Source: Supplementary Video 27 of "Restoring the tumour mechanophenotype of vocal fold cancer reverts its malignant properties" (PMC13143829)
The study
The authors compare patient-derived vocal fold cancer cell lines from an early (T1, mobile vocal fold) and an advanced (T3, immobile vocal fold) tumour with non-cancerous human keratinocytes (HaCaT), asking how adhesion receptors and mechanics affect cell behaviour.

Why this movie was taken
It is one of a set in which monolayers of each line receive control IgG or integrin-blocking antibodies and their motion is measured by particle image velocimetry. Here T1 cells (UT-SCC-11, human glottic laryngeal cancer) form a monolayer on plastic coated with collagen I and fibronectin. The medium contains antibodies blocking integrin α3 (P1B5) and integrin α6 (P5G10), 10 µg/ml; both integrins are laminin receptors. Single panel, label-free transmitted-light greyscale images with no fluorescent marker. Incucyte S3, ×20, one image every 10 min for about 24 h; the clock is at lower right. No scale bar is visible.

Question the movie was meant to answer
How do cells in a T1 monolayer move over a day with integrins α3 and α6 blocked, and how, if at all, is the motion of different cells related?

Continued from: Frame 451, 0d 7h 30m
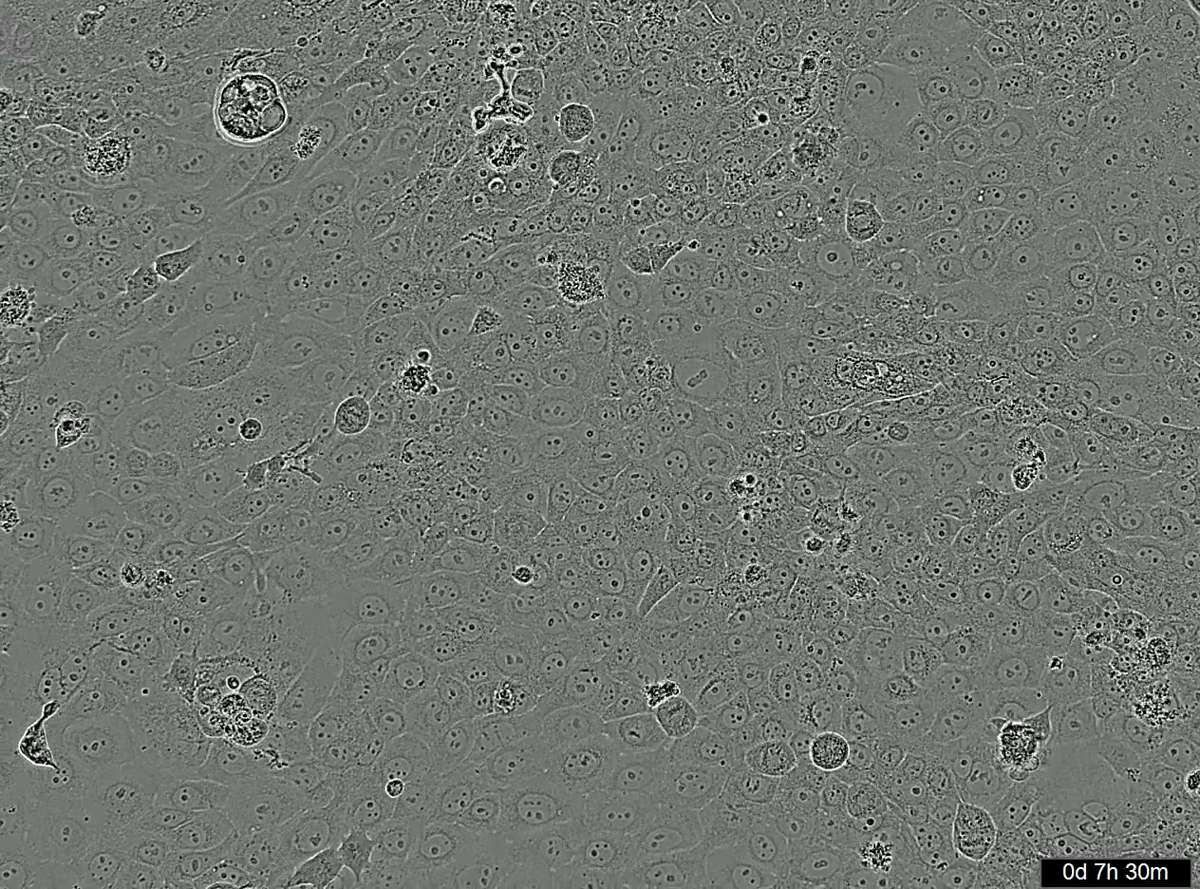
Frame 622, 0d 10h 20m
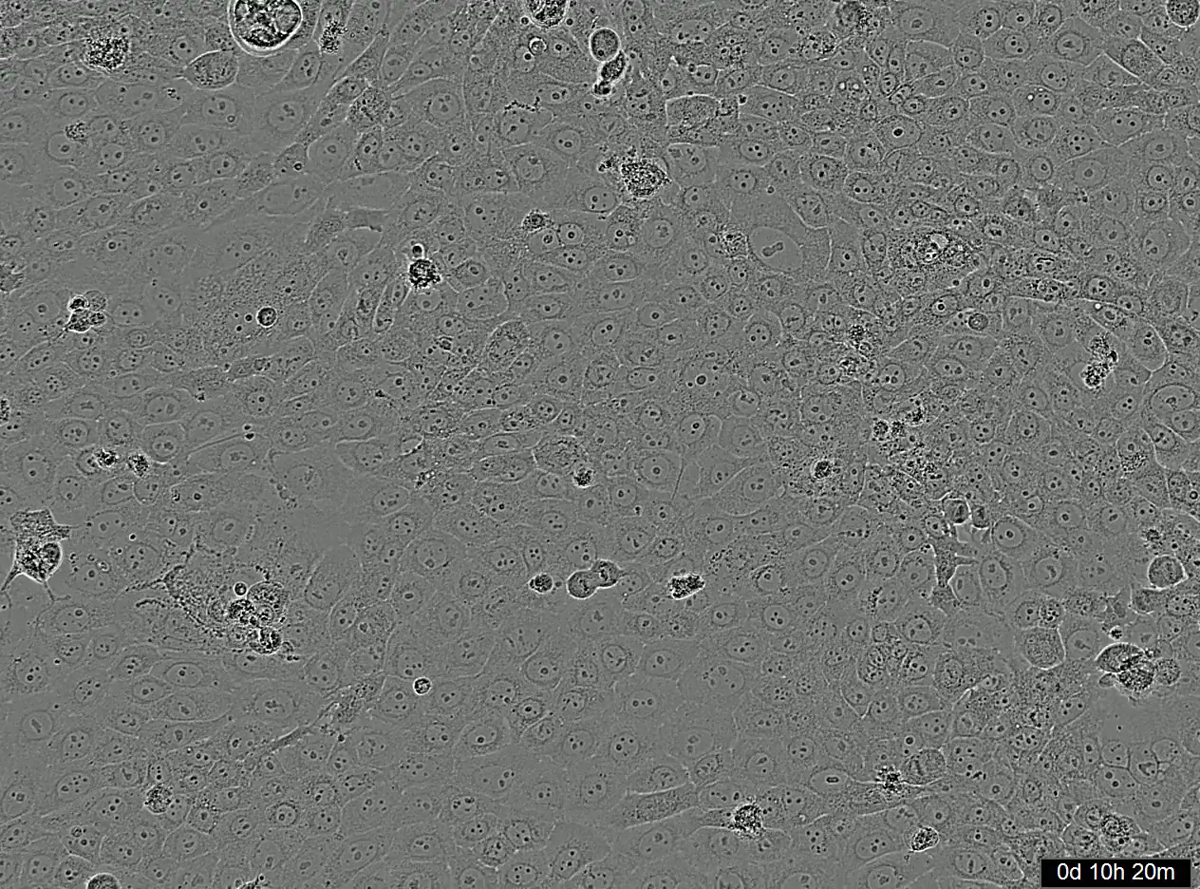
The blocked sheet keeps flowing as one linked layer at an almost unchanged pace, about two cell widths in 170 minutes. Cells near the left edge move mostly straight up, while those in the centre and on the right lean clearly right. Headings therefore vary gradually across the sheet, as expected if junctions pass force over many cells.

The contracted lower-left body briefly breaks from this order. It rounds by 8 h 20 min, darts forward by more than a cell width in about 20–30 minutes at several times the sheet's speed, then puts out thin processes and from 9 h travels at the sheet's pace. It probably lost its grip, slid over the layer and attached again.

Divisions continue: a left-hand oval splits by 7 h 50 min, one below the compartmented body by 9 h 50 min, and a low-middle oval by 10 h 20 min. An upper-middle sphere blebs by 8 h 50 min, probably dying. At lower right, the sphere that rounded around 7 h stays round until about 8 h 30 min, then turns ragged and is no longer distinct by 9 h 20 min; a slow division or a death could explain that. No lasting gap opens.

The broad central cell keeps its paired bars inside an intact nucleus, as nucleoli would.

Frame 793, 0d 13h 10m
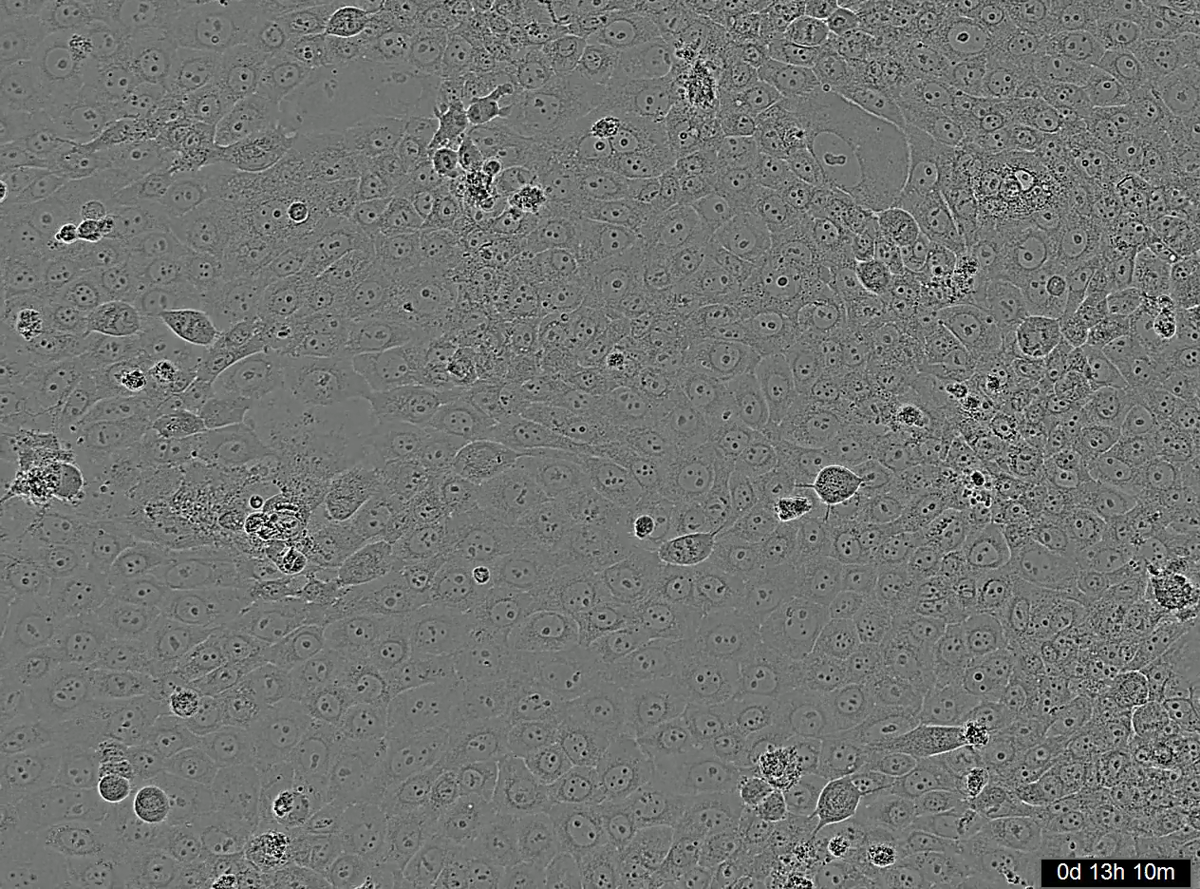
The blocked sheet still flows as one linked layer, slightly more slowly at just under two cell widths in 170 minutes, but its heading is turning. Left-hand cells move mostly straight up, while those on the right and low in the centre now travel as far right as up or farther. Neighbours largely keep their order, so junctions probably pass this turn across many cells. The process-bearing body at the left edge keeps the pace of its neighbours, and the large compartmented body is carried out of the field.

Most mitoses stay quick: an oval low in the middle divides by 11 h 10 min, a tailed upper-left cell by 12 h 40 min, and a spindle right of centre forms two round daughters by 12 h 10 min that soon flatten. By contrast, a sphere at lower left and a rounded cell right of centre, held by thin fibres, stay round for about two hours; delayed mitosis or poor respreading could explain this. A second sphere beside the lower-left one turns granular by 12 h 40 min.

An upper-middle sphere breaks into blebs by 13 h 10 min, probably dying, without a clear gap.

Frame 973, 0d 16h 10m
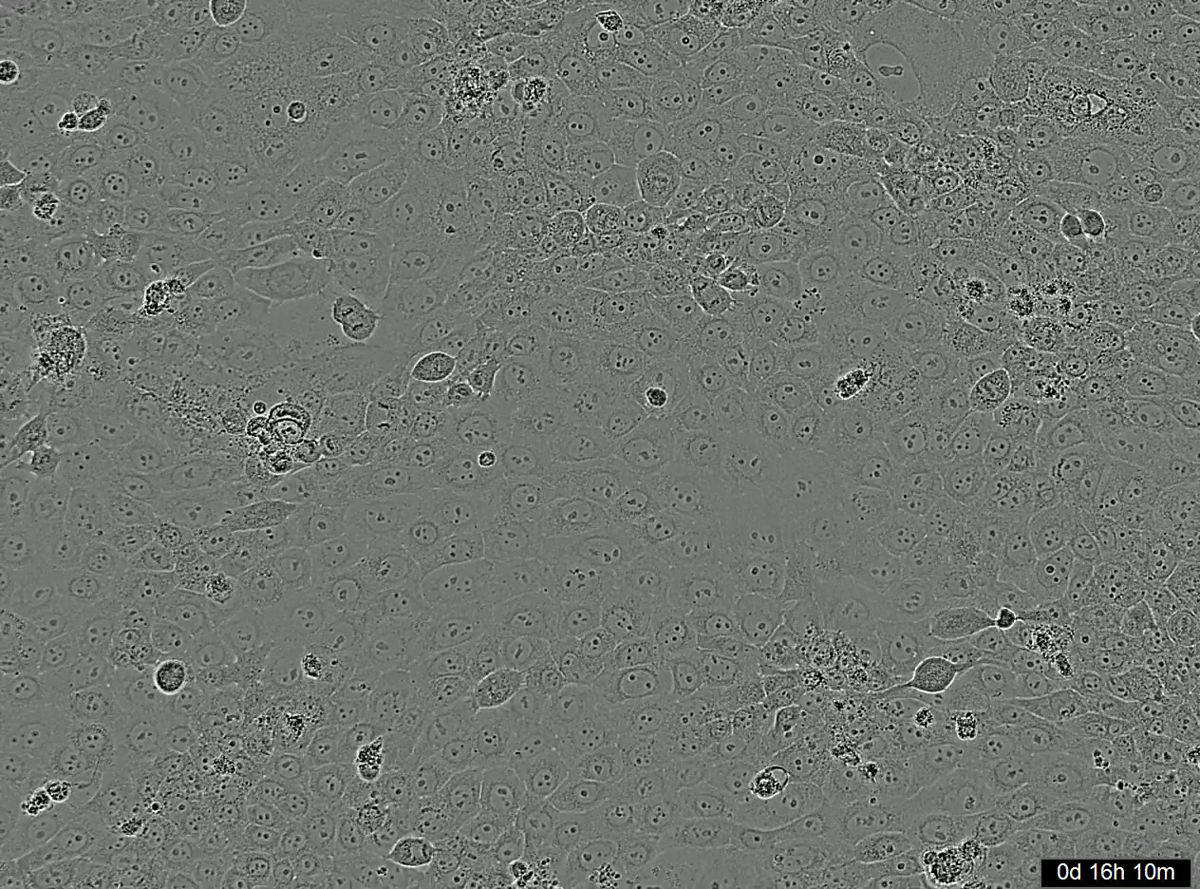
The blocked sheet still flows as one linked layer at a steady pace, about two cell widths in three hours, but the rightward turn I described at 13 h 10 min has eased. Cells on the left and in the middle now travel almost straight up, while those on the right lean right, and at lower right they again advance more upward than sideways. Steering therefore shifts by region and reverses within hours, as expected if junctions continually rebalance local pulls.

The two long-rounded cells part ways. The one right of centre, held by fibres, roughens by 14 h 10 min and is reduced to granules by 14 h 40 min, so it probably died. The lower-left sphere stays round for about five hours in all, suggesting arrest or failed respreading. Ordinary mitosis continues: the oval near the centre divides by 13 h 40 min, and an upper-right sphere becomes two round daughters by 16 h 10 min. A lower-right spindle darkens and shrinks to a dense knot, perhaps dying. No clear gap opens.

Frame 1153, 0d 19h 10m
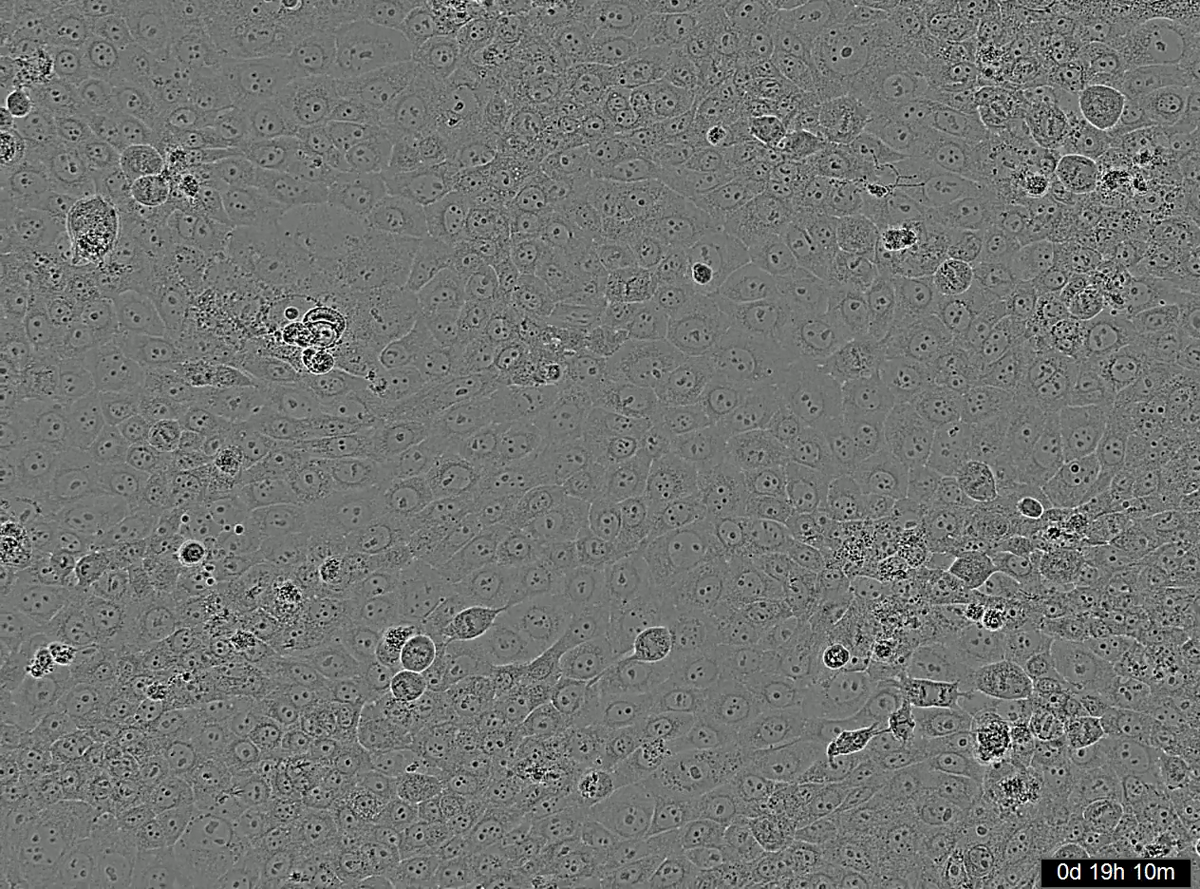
The blocked sheet keeps flowing as one linked layer at an unchanged pace, about two cell widths in three hours, and headings vary less than before. Most cells now move mainly upward, those along the left almost straight up and those elsewhere leaning modestly right, as expected if junctions keep evening out local pulls. The left-hand vesicle cluster, sitting within granular surroundings, advances nearly as far as the sheet around it, so even this debris-laden patch is carried with the flow.

The long-rounded lower-left sphere breaks into blebs by 17 h 10 min, then contracts to a small dense ball, so its arrest or failed respreading probably ended in death. Low on the right, a spread cell becomes densely granular by 17 h 40 min and condenses into a smooth, angular body by 19 h 10 min, probably another dying or strongly contracted cell.

Mitosis continues nearby: a central oval forms two daughters by 17 h 40 min that flatten, and fresh cells round up at upper right and low in the middle. No clear gap opens.

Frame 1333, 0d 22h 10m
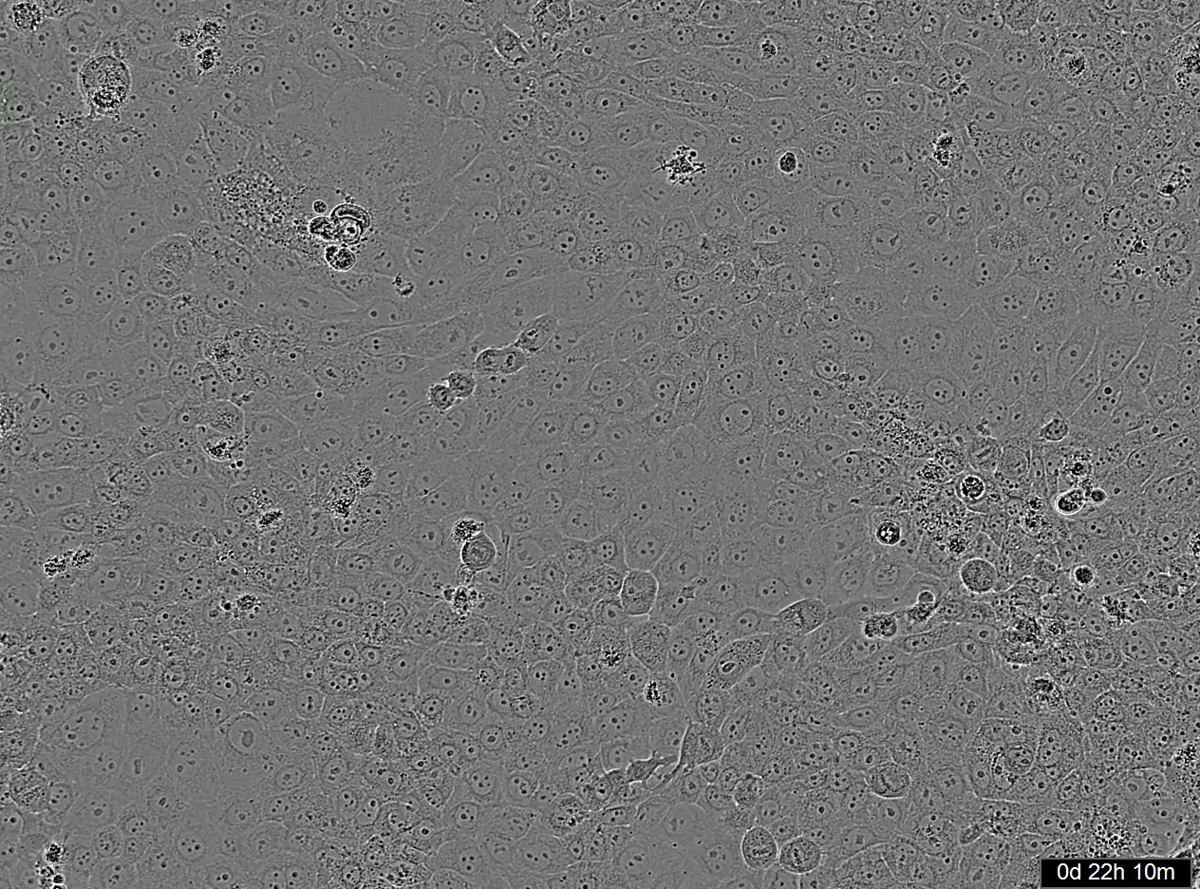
The blocked sheet keeps flowing upward as one linked layer at a steady pace, roughly two cell widths in three hours. Cells near the left edge move almost straight up, with the upper left outpacing the lower left, while those in the centre lean clearly right. Gradual differences like these still fit force passed through junctions.

Death now clusters in one neighbourhood at lower right. One rounded cell breaks into a ring of blebs by 20 h 40 min and at least one neighbour follows by 21 h 10 min; both then condense into dense bodies. This is probably apoptosis, perhaps from shared local stress or crowding. The two contracted cells beside them stay tethered as they travel. Another cell bursts into granules in the upper middle by 21 h 40 min. No lasting gap opens.

Mitosis continues: a tailed oval left of centre divides by 20 h 10 min, and two neighbouring cells form daughter pairs by 22 h 10 min. A nearby sphere stays round for all three hours, perhaps delayed in mitosis.

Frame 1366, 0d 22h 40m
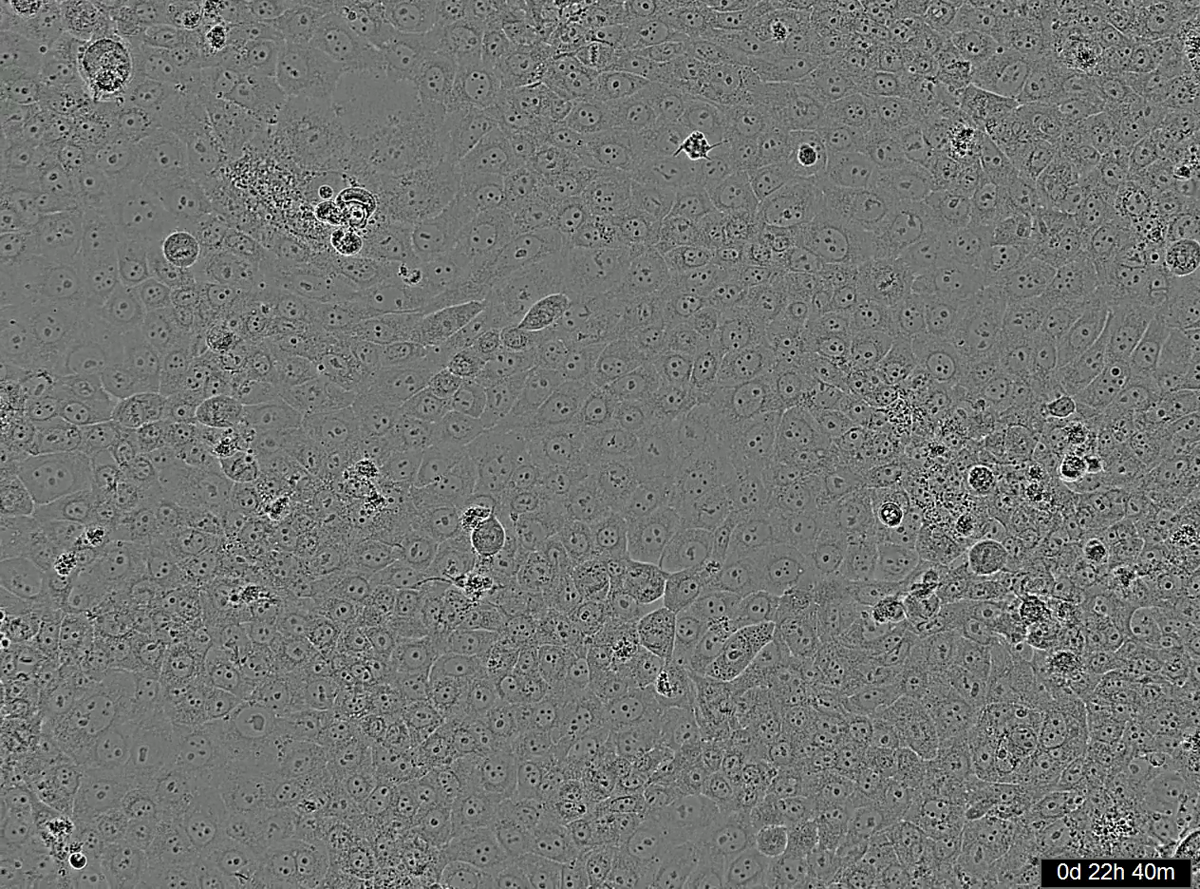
The blocked sheet keeps flowing upward as one linked layer, by roughly a third of a cell width in 30 minutes. Many left-hand cells again move nearly straight up while those near the centre and upper right lean right, so the gradual spread of headings still fits force passed through junctions.

Another round of mitosis resolves without disrupting this flow. An oval low on the right, with paired chromosome bands at 22 h 10 min, cleaves by 22 h 20 min and has flattened by 22 h 30 min. Of two rounded neighbours low in the middle, one divides by 22 h 30 min as the other elongates. The daughter pairs left of centre also respread, again suggesting that this does not require the blocked integrins. A spread cell on the left becomes a sphere with a probable metaphase plate, while the lower-right sphere stays round.

The upper-middle granule burst goes on condensing into a compact, spiky body, shrinking by about a third in these 30 minutes, and its neighbours keep the layer closed, consistent with death by contraction and blebbing. The lower-right dying cells remain in place within the stream.

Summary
These T1 cells form a closed epithelial sheet that flows, divides and loses cells without opening lasting gaps. From the first hour, cells across the field travel the same way, at about one cell width per hour. Between about 3 and 6 h the flow eases to roughly three-quarters of that and then stays nearly steady, with the slowing clearest on the left. Neighbours largely keep their order: a vesicle cluster at lower left at 5 h 0 min is still carried within its granular surroundings at 22 h 40 min. Heading and speed vary gradually between regions, first as a left-to-right fan, later as a rightward turn on the right and low in the sheet around 11–13 h that eases by 16 h. Junctions probably share the pull while unblocked integrins give traction on collagen and fibronectin. Cells round up, divide and usually respread within tens of minutes, while others bleb, burst into granules or condense. In the last hours, several deaths cluster at lower right (20–21 h).

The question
With α3 and α6 blocked, the cells move persistently for the whole day, and their motion is strongly related: about 95% of their motion is shared in direction for most of the day. Even after the common drift is subtracted, neighbours stay alike over some three to four cell widths, with slow shear instead of independent wandering. The study's T1 sheet in control IgG also streams as one layer with the same degree of alignment, so this coordination neither needs the antibodies nor is abolished by them. The blocked field does run slower: the IgG field starts at a similar speed and rises slightly, so late in the day the blocked cells move at about 60% of its pace. T1 fields with α3, α6 or β1 antibody alone stream too. With one field per condition, a real slowing by the double block is possible but not shown. Stage drift explains little: the wells head in different directions, some turn over the day, and the non-cancerous sheet in IgG almost stops.

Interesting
First, the sheet holds one overall heading for nearly a day with no visible free edge. Confluent human keratinocytes can also migrate together over millimetres without a wound (PMC6131553), so this field may be part of a larger stream or rotation. The slow turning of heading in the α3-only and α6-only wells would fit that, but it is a guess. Whole-well imaging would show the geometry; E-cadherin blocking or Rac inhibition would test coupling.

Second, some cells stay round for hours and then die (about 11–17 h), while most respread quickly. This could be mitotic arrest or failed reattachment. I am moderately sure of the deaths but unsure of mitosis. Histone and caspase-3/7 reporters, compared with IgG, would separate these.

Third, the large compartmented body keeps its outline while its contents rearrange, from 0 h until it leaves the field at about 12 h. It could be a cell-in-cell structure (entosis) or a vacuolated cell, and I am unsure which. Mixed labelled cells, membrane and LAMP1 staining, and ROCK inhibition would tell.

